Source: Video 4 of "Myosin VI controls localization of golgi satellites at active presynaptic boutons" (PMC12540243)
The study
The authors film Golgi satellites, small Golgi-related organelles, in cultured rat hippocampal neurons, and test what affects their movement and position in axons.

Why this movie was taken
It images the organelles and neuronal activity at the same time. Living neurons, with no drug treatment stated, express tagged St3gal5 (Golgi satellite marker, green) and the calcium indicator GCaMP6s (magenta, brighter when calcium rises). The caption says St3gal5-GFP; the methods say St3gal5-Halo with a dye. Colours are display colours. Methods: days 14-16 in culture, two-camera TIRF system, 10 frames per second for 3 min. The frames shown are single panels with a clock running from 00:00 to 02:29, read as min:s. Scale bar 10 µm.

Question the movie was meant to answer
How do the Golgi satellite and calcium signals behave along the axon over time, and is there any relation between them?

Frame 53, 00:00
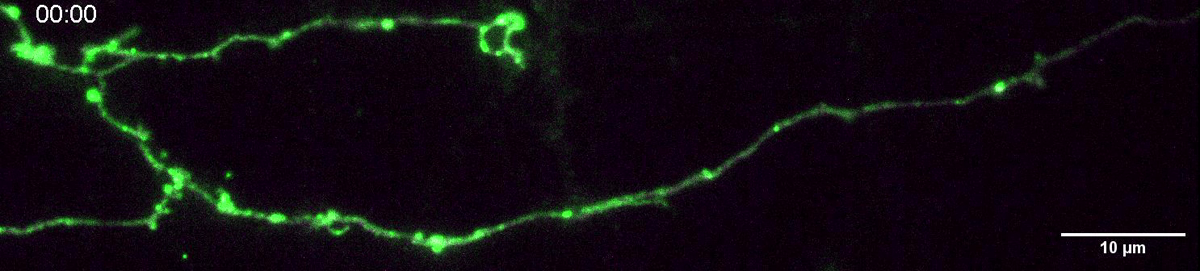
This is a branching axon of a cultured rat hippocampal neuron, and the experiment asks whether its small Golgi-related organelles behave differently when the axon fires. St3gal5 is a Golgi sialyltransferase that makes the ganglioside GM3, so its puncta mark satellites that could modify glycans far from the cell body. Axonal organelles generally ride microtubules, with kinesins carrying them outward and dynein back, and they pause or anchor at preferred places. Action potentials open voltage-gated calcium channels, especially at presynaptic boutons. GCaMP6s reports that rise, though its slow decay blurs individual spikes. Calcium can stop some cargoes, as known for mitochondria through Miro (PMC4211407); whether satellites respond is the open question.

At the start the axon looks quiet: GCaMP6s is barely detectable along the shaft, consistent with resting calcium. St3gal5 is unevenly distributed, with bright puncta and larger clumps strung along a fainter continuous shaft. The clumps crowd around the branch point and swellings just beyond it, while the long unbranched stretch carries only sparse puncta. I call that stretch distal, although the cell body is out of view and its side is a guess. The swellings are probably boutons or satellite clusters, but no synaptic marker confirms this. The fainter shaft signal may be enzyme in other membranes or unresolved carriers. One frame cannot show which satellites are moving, or in which direction.

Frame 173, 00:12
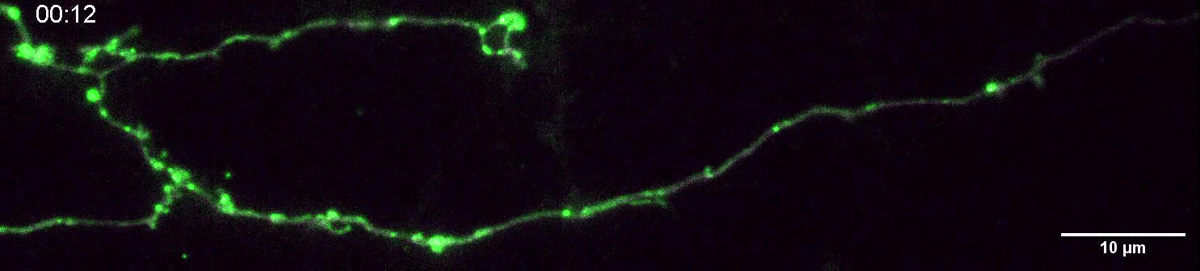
The axon remains electrically quiet, as far as GCaMP6s can show: no calcium rise travels along the shaft or lights up a swelling, so this stretch serves as a resting baseline. St3gal5 carriers nevertheless travel in it. From about 00:05 a faint one runs roughly 5 µm along the upper branch toward the looped ending, at about 0.7 µm/s. At about 00:11 a compact satellite detaches from the clump at the lower branch point and sets off along the main shaft. Steady runs of this kind fit transport by microtubule motors, and they start without any detectable calcium transient.

Most satellites hold their places, including the large clumps, which suggests they are anchored or paused. The bright distal satellite slips about 0.6 µm toward the branch point, mostly after 00:05, and one on the upper branch moves about half a micrometre toward the loop. These short slips are probably brief pulling against a tether, or opposing motors nearly balanced. In the loop, a small punctum separates from an elongated neighbour, which could be fission or two carriers parting. The fainter shaft signal dims slightly, probably through bleaching.

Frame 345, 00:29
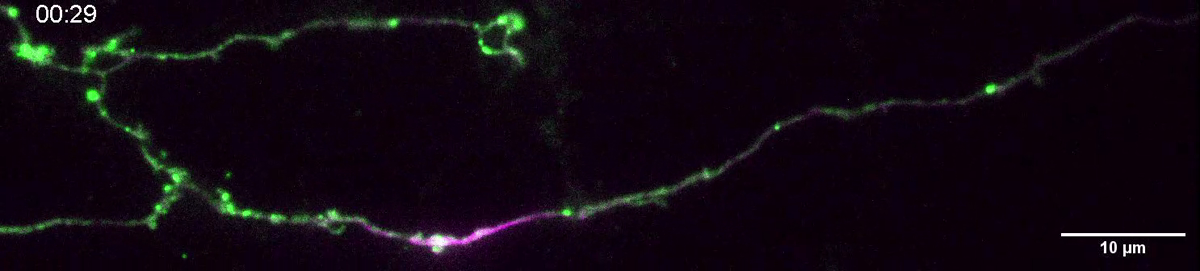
The axon probably fires a spike, then raises calcium locally. Between 00:15 and 00:16 GCaMP6s jumps within 0.3 s at sites spread over some 40 µm, from the upper fork through the linking segment and lower branch point to the swelling just beyond the largest St3gal5 cluster. The rise is strongest at swellings and halves in about half a second, near the indicator's own off-rate (1-5 per second, PMC5138832). Such synchrony fits an action potential opening channels at boutons. The far distal shaft and the loop show no detectable rise.

From 00:23 GCaMP6s brightens over only about 15 µm, around the largest cluster and the shaft distal to it. It partly falls by 00:26, returns within a second and stays high. The branch point is silent this time, so local channel opening or release from axonal ER is likelier than another propagating spike.

The satellite that left the lower branch point covers about 2 µm, then pauses from 00:16 to 00:25 just short of the next swelling. It was already slowing before the brief transient. It then resumes at about 0.7 µm/s and passes the swelling while calcium there is at baseline. The cluster stays put.

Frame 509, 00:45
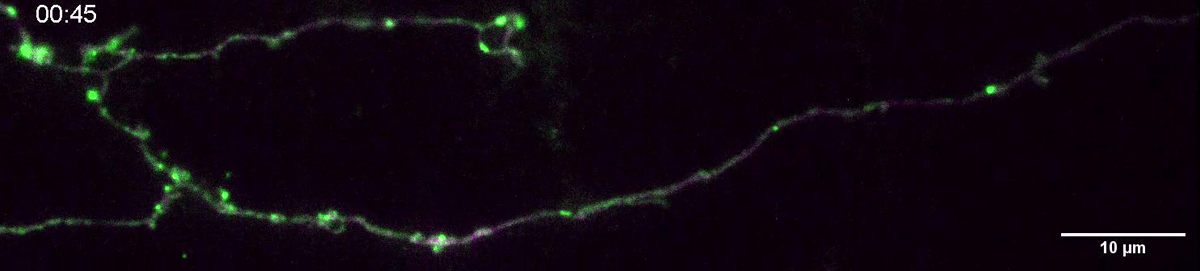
The axon holds its local calcium high for several more seconds, then clears it. GCaMP6s stays bright around the largest St3gal5 cluster and the shaft just distal to it until about 00:37, then falls to baseline by 00:40. A plateau this long outlasts the half-second decay after the earlier brief transient, so entry or release probably continued throughout. Once it stopped, plasma-membrane pumps, sodium-calcium exchange and uptake into ER or mitochondria would clear the calcium, helped by diffusion along the shaft. The branch point and the far distal stretch never clearly join, which supports a local source. The looped ending gives a separate one-second flash at about 00:40, and the swelling beyond the cluster begins to rise again from 00:43.

One satellite is in transit meanwhile. The punctum that left the lower branch point advances about 6 µm toward the cluster. It pauses near 00:31-00:35, then runs on at about 0.5 µm/s, all in near-baseline calcium, so this pause needs no calcium signal. On the upper branch another satellite moves about 0.7 µm toward the loop, then turns back from 00:43, also away from the calcium rise. The cluster itself stays in place, and its recovery releases no visible wave of satellites.

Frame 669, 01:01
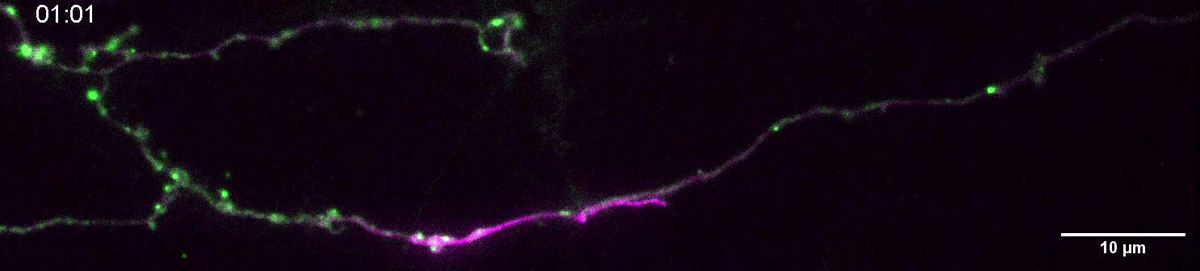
The axon raises calcium locally again, this time in stages. By 00:48 GCaMP6s brightens in a thin process running beside the shaft distal to the largest St3gal5 cluster. The shaft back to the cluster follows strongly at 00:56, falls by 00:59 and is brightest at 01:01. This repeated rise suggests renewed calcium entry or release. The order hints at a start in the thin process, but the staged timing does not prove spread. Calcium fills the whole thin process yet barely enters the main shaft alongside and beyond it, so the process may be a short side branch or a separate neurite lying along this axon. The loop flashes briefly again at about 00:51.

The travelling satellite keeps moving at about 0.5 µm/s along the shaft and enters the raised calcium from about 00:53. It slows to about 0.3 µm/s as it nears the cluster and crosses into its strongest rise at 01:00-01:01 without stopping. Raised calcium is therefore not enough to arrest it at once, though the slowing could reflect calcium or the crowded cluster. The cluster and the satellite between it and the thin process stay essentially in place. On the upper branch, a satellite moves about 1.5 µm toward the branch point by 00:49, away from the main rise.

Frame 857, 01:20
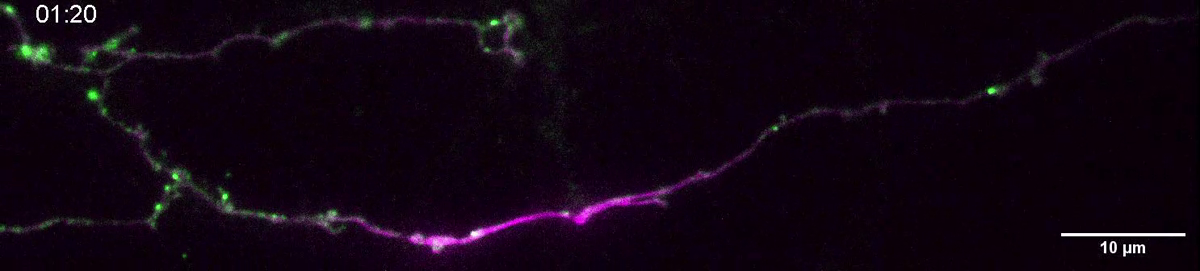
The axon now delivers two satellites to one calcium-active swelling. The traveller from the lower branch point reaches the largest cluster at about 01:04, and a cluster satellite just ahead of it departs at about 01:05. Both then move distally, the leading one reaching the adjacent swelling at about 01:15 and the trailing one at about 01:18, where they settle side by side. Because the puncta touch inside the cluster, an exchange of identity or contents is possible. The full journey, if one organelle, is about 25 µm in just over a minute.

Calcium changes around them. GCaMP6s in the cluster domain nearly clears at 01:05, rises weakly at 01:08 and climbs strongly from 01:15. The leading satellite arrives as that rise begins. The trailing one still moves more than a micrometre through high calcium before halting, so the swelling itself probably matters at least as much as calcium. Capture there would suit a bouton, but calcium-induced stopping remains possible.

Elsewhere, one-second flashes appear beyond the thin process (01:08) and at the swelling beside the lower branch point (01:10), and roughly 9 µm of the upper branch lights up at 01:17-01:18. The shaft between stays dim, favouring independent local sources. By 01:20 the main shaft beyond the thin process is bright while the process has dimmed, so the two rise separately.

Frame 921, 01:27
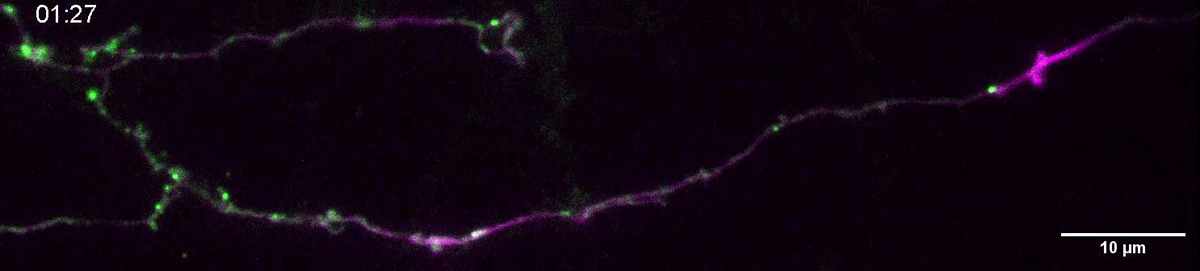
The axon now raises calcium at a third site while the earlier rises recede, so calcium handling looks like a set of separate local domains. The upper branch lights up again by 01:21, over roughly 10 µm as before but a little nearer the loop, and is dim by 01:25. The main shaft beyond the largest cluster clears gradually, leaving a residue around the cluster and neighbouring swelling. Then, within about a second before 01:27, GCaMP6s jumps from baseline across an irregular swelling and its adjoining shaft, roughly 12 µm in all, far along the axon. That stretch is therefore not simply unresponsive, as the earlier quiet might have suggested.

The long shaft between the sites stays dim, arguing against calcium diffusing from one to the next. Local channel opening or ER release is likelier, though electrical spread that only some sites convert to calcium remains possible.

The two satellites that reached the swelling beyond the cluster remain there as its calcium partly falls, so an easing of calcium does not release them within these few seconds. The bright distal satellite sits at the edge of the new rise, but it was already stationary beforehand, so this is too early to test a calcium effect.

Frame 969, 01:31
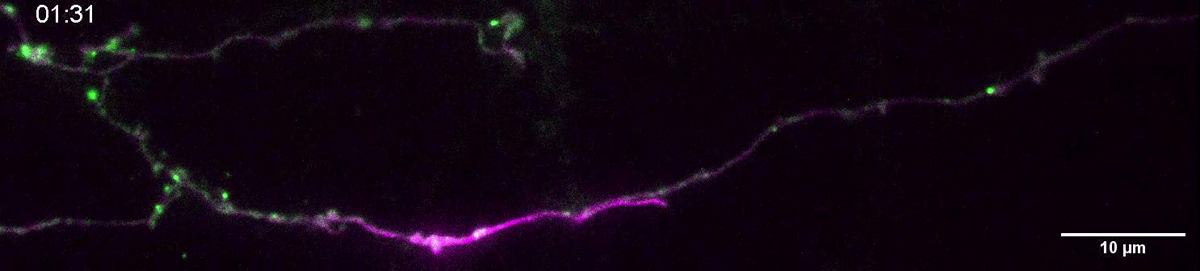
The axon now passes calcium activity between its domains: one clears as others rise, and none fires the whole arbor. At the far distal site, GCaMP6s starts at the irregular swelling and within about half a second reaches back past the bright satellite, peaking just after 01:27. At about 01:29, while the swelling is dimming, the shaft beyond it brightens a second time, along roughly 10 µm at once, and the site is near baseline by 01:31. The apparent outward shift is therefore two pulses covering different stretches rather than one slow wave, which fits renewed local channel opening or release. The outer upper branch brightens at 01:28, reaching weakly into the loop, and is dim by 01:29. The largest cluster and its distal shaft then rise strongly from 01:30, with the thin process following. The shaft between sites gains only a faint tint, so a weak shared trigger remains possible.

The distal satellite gives a useful test: calcium surrounds it and clears, yet it moves no more than about 0.2 µm. A full rise-and-fall cycle therefore neither mobilises nor visibly releases it, though its prior immobility leaves calcium-induced stopping untested there. The two satellites newly settled beyond the cluster also stay as calcium climbs again.

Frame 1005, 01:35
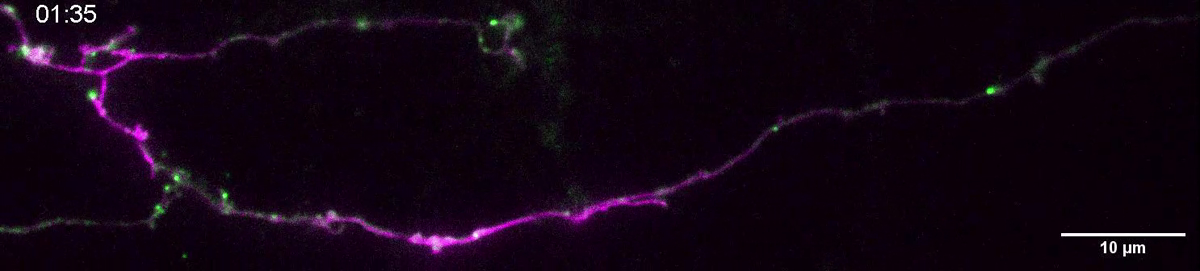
The axon now raises calcium at a fourth site, the segment linking its two branch points, where both origin and spread can be seen. GCaMP6s first brightens at 01:32 beside the large round St3gal5 satellite. It reaches the upper fork, about 3 µm away, in roughly a second, then the swelling on the other side. A few micrometres per second suits regenerative ER release or diffusion from local entry, and is far too slow for an action potential. After a brief plateau, the whole segment and fork brighten together by 01:35, suggesting a second, broader pulse.

The satellite-rich lower branch point stays dim between this site and the largest cluster. Near that cluster calcium falls while the shaft beyond the thin process brightens weakly, consistent with spread down the axon.

The round satellite does not move although calcium starts beside it, and the others hold too. Proximity to the origin hints at a shared compartment, but one event cannot link them.

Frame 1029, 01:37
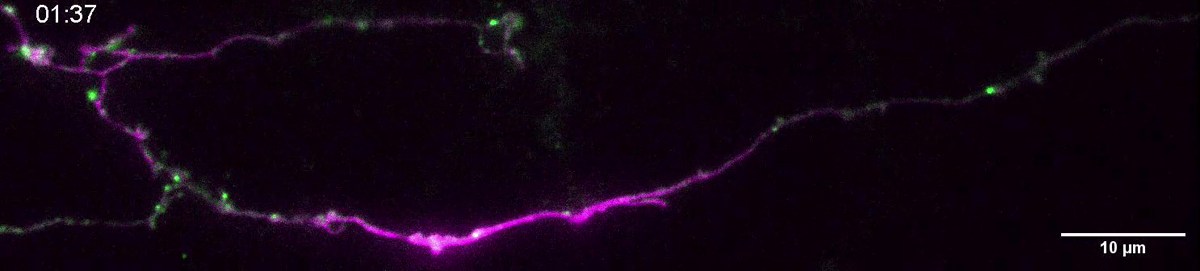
The axon winds down calcium in its linking segment while recharging the domain around the largest St3gal5 cluster, so neighbouring stretches again run out of step. GCaMP6s fades smoothly across the segment, the upper fork and its branches together, losing about half its rise in roughly two seconds. After the brief synchronous transient near 00:16 the same segment halved in about half a second, so this fade is too slow to be the indicator alone. Some entry or release probably tapers on, or a larger calcium load is taking longer to clear. The swelling on the segment keeps more signal than the thin shaft beside it, perhaps because its volume holds more indicator or pumps act more slowly there.

The main shaft stays raised, then brightens again by 01:37 from the cluster past the thin process, while the satellite-rich lower branch point remains dim. Renewed local entry or release explains this better than calcium passing from the fading segment.

The round satellite sits through a calcium rise and substantial fall without moving; it stands out more because the surrounding GCaMP6s fades. Other satellites also hold, so the falling calcium triggers no visible departure.

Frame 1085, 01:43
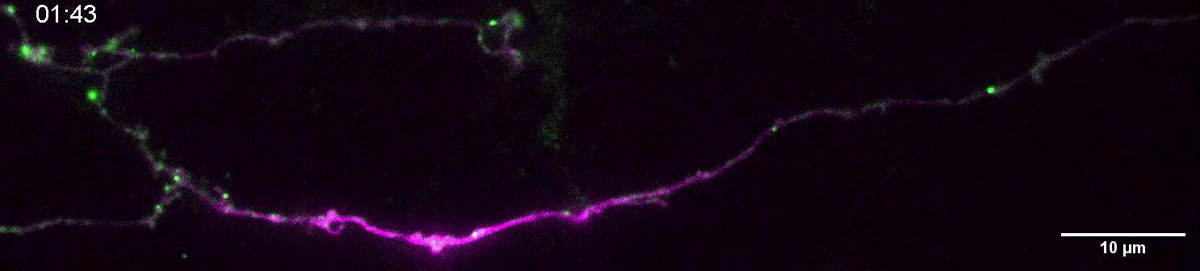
The axon sustains calcium in the domain around the largest St3gal5 cluster and extends it back toward the lower branch point, while the linking segment finishes clearing. GCaMP6s strengthens in the swelling between cluster and branch point by 01:39, then rises more weakly along the next several micrometres of shaft, reaching the edge of the branch point by about 01:41-01:43. Movement over seconds suits diffusion or regenerative ER release from a still-active source, and is too slow for an action potential. The thin process and shaft beside it dim meanwhile, so the domain's activity shifts toward the branch point rather than simply growing.

The linking segment and upper fork are near baseline by 01:40, so clearance there proceeds independently of the sustained signal a short distance away.

A satellite on the upper branch steps about 1 µm toward the branch point at 01:37-01:39, then stops again, in a stretch where calcium is low. The cluster, the two satellites in its neighbouring swelling and those at the lower branch point hold as calcium stays high or approaches. The round satellite also stays after calcium clears. Local conditions therefore start and stop movement without an obvious calcium cue.

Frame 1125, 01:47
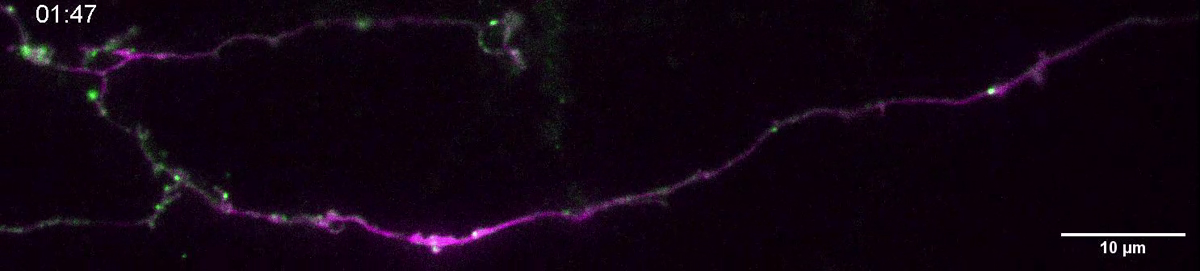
The axon winds down its longest calcium episode while two distant domains recharge. Around the largest St3gal5 cluster, GCaMP6s falls gradually over about four seconds, with the swelling toward the lower branch point and the shaft beyond the thin process fading most and the cluster itself staying bright. Slow retreat toward the cluster suggests that entry or release is weakening there while the edges clear, or that its larger volume simply empties last.

At about 01:46 calcium rises in the far distal shaft around the bright satellite, reaches the irregular swelling within about a second, and by 01:47 extends weakly back along the axon. The upper fork and upper branch then brighten by 01:47. A distal rise also shortly preceded an upper-branch rise near 01:27, so a weak shared trigger gains some support, though two pairings could be chance.

The distal satellite is engulfed again without visibly moving, and the cluster and round satellite also hold, so calcium still shows no consistent link to transport.

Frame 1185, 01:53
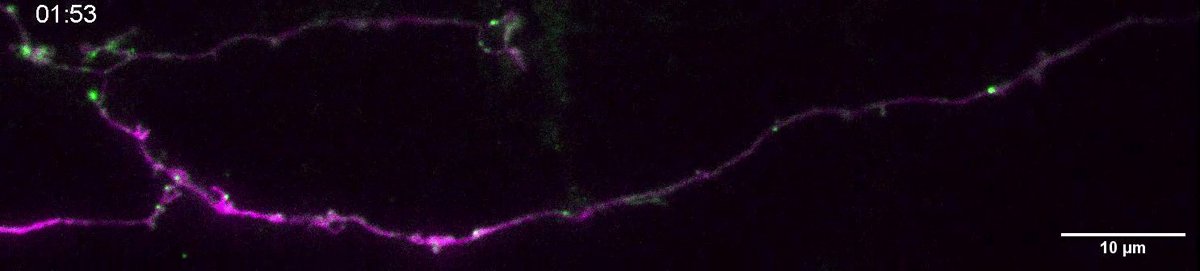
The axon shifts its calcium activity back toward the lower branch point, which joins in strongly for the first time since the brief synchronous transient near 00:16. While the upper branch and far distal shaft clear, GCaMP6s jumps between 01:49 and 01:50 from the largest St3gal5 cluster back to the swelling beside the branch point, fills a short side process there and reaches the branch point more weakly. After a slight fade, that swelling brightens again by 01:53, as the linking segment below the round satellite and the outer part of the lower branch light up within about a second. The stretch joining that branch to the branch point is much dimmer, so calcium diffusing outward is unlikely. Near-simultaneous rises at separated sites strengthen the case for a shared electrical trigger that only some sites convert to calcium, though independent sources remain possible.

One satellite, a few micrometres beyond that swelling, slips about 0.4 µm distally as calcium rises around it. High calcium therefore does not freeze it, and a single slip cannot show that calcium set it moving. The satellites at the branch point and on the side process sit within raised calcium for about three seconds yet stay put.

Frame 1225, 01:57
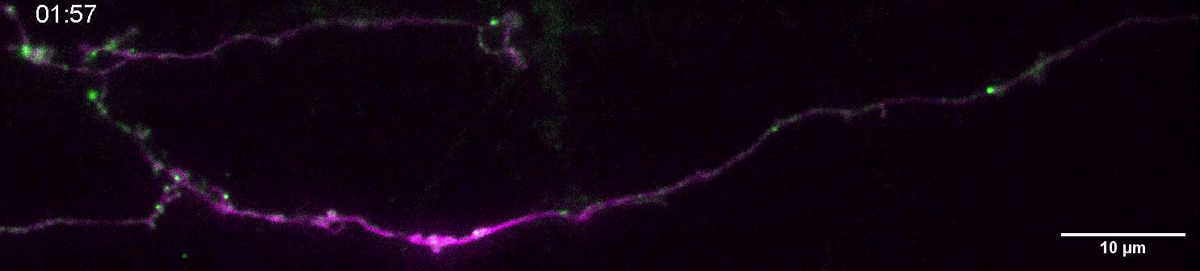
The axon moves its calcium activity outward again: the lower branch point and its neighbours clear while the domain around the largest St3gal5 cluster recharges. GCaMP6s fades across the linking segment and the outer lower branch by about 01:54, so entry or release there was brief. The satellite-bearing arm joining that branch to the branch point instead strengthens slightly at 01:54-01:55, as both neighbours fall, then dims. That lag fits calcium seeping in by diffusion or a weak late local rise.

Meanwhile the cluster and the shaft just distal to it brighten abruptly by 01:54 and stay high through 01:57, while the swelling near the branch point empties. The thin process remains comparatively dim, another sign that it is regulated separately. The upper branch near its fork also gains a modest rise at about 01:55, without an obvious link to the cluster's timing.

Satellites at the branch point, on its arm and on the side process hold position through the full rise and fall. Recovery therefore does not restart transport here within these few seconds.

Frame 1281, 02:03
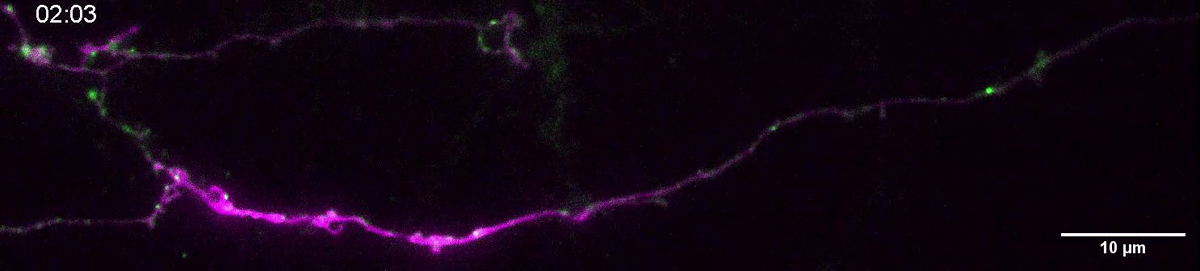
The axon fires calcium at its looped upper ending more strongly than in that ending's earlier brief flashes, then abruptly reloads the shaft between the lower branch point and the largest St3gal5 cluster. GCaMP6s lights the loop and the end of its branch at 01:59, then falls substantially by 02:00, so entry or release was brief. Around the cluster, calcium stays raised throughout, suggesting continued input.

Between 02:02 and 02:03 roughly 15 µm of shaft brightens strongly, including the swelling near the branch point and its small side process. Filling that length within about a second is faster than the few micrometres per second seen in the linking segment, favouring near-simultaneous channel opening over diffusion from the cluster. A short process at the upper fork brightens too while the linking segment stays dim, again consistent with a shared trigger read out at selected sites.

The satellites on the side process and at the branch point hold position as calcium surges around them, as does the one in the loop, so high calcium still does not mobilise them.

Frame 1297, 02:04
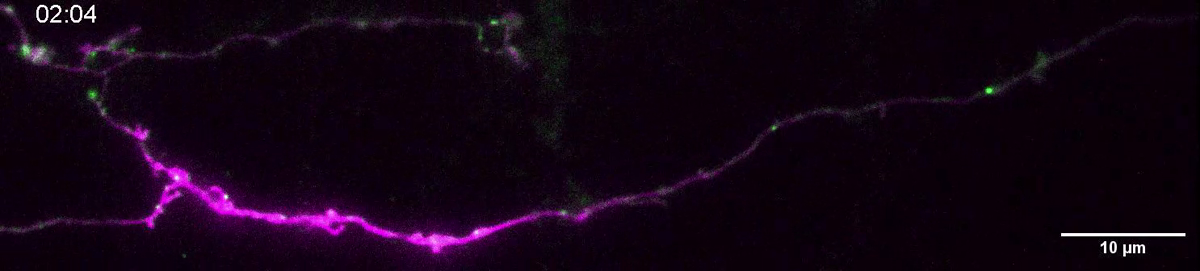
The axon now extends its calcium surge upstream, recruiting the lower branch point, its satellite-bearing arm and then the linking segment. GCaMP6s builds over about a second at the branch point and along the arm, with a weaker rise just into the lower branch. The linking segment stays dim until its swelling, about 3 µm away, starts to brighten. Within a few tenths of a second that swelling is strong, and signal reaches toward the round satellite.

The shaft between swelling and branch point lags slightly, so simple diffusion from the branch point is unlikely; electrical spread opening channels at a responsive swelling fits better, though rapid regenerative ER release is possible. The linking segment stayed dim a second earlier, so its response may need stronger or longer drive. Meanwhile the upper-fork process fades, so recruitment remains selective.

Compact satellites on the branch point, arm and side process hold position. Fainter St3gal5 in the linking segment becomes too masked by GCaMP6s to track.

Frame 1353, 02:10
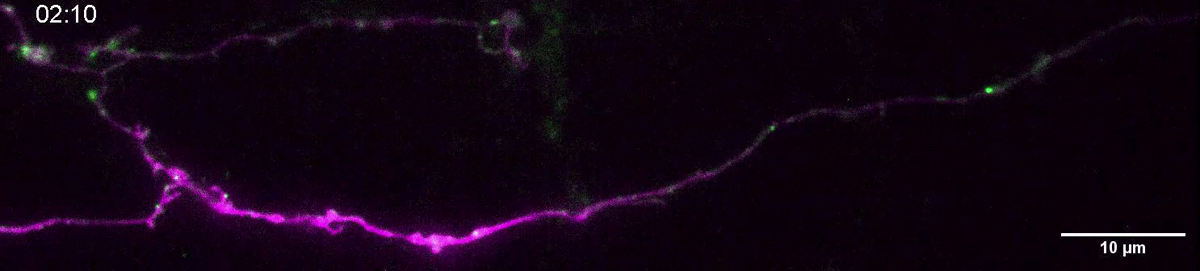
The axon holds its widest calcium episode for about six more seconds while its edges are driven again, so input evidently continues. GCaMP6s stays high from the lower branch point past the largest St3gal5 cluster, too long for the indicator's decay after one spike. The linking segment loses signal by 02:06-02:07, recharges by 02:09 and dims again by 02:10, a pulsed response beside a sustained one. That fits repeated bursts or local release cycles, with faster clearance in the thinner segment.

The outer lower branch now fills too, brightening from about 02:07 and strongly by 02:10, as the branch point begins to fade. The domain also extends several micrometres distally, toward the thin process. Both advances over seconds could be diffusion, regenerative ER release or late local entry.

Compact satellites at the branch point, on its arm and on the side process hold position throughout, so even sustained calcium does not mobilise them; stopping remains untested because they were already stationary.

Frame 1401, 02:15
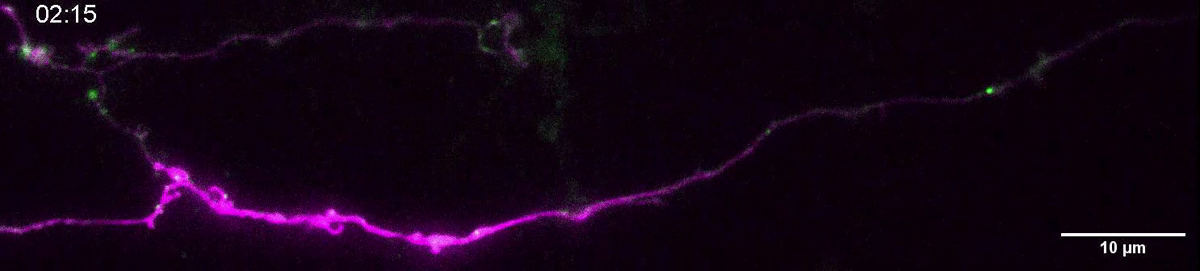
The axon keeps driving its core calcium domain but lets the linking segment drop out. GCaMP6s recovers at the lower branch point, which had begun to fade, and strengthens along its satellite-bearing arm and the shaft toward the largest St3gal5 cluster. Sustained or repeated entry or release must therefore still outpace clearance there. The swelling on the linking segment dims, brightens briefly around 02:13, then nears baseline by 02:15, so its coupling to the branch point remains intermittent. This thin segment may clear calcium faster or respond only to stronger drive.

Distally, the shaft beside and beyond the thin process weakens around 02:12-02:14, then brightens by 02:15 over roughly 15 µm more shaft. A fresh pulse explains this renewed advance better than steady diffusion from the core, though its origin is unresolved.

Satellites at the branch point and on its arm stay put. The side-process satellite also holds position, becoming harder to distinguish as GCaMP6s brightens around it. More than ten seconds of raised calcium here thus triggers no visible transport.

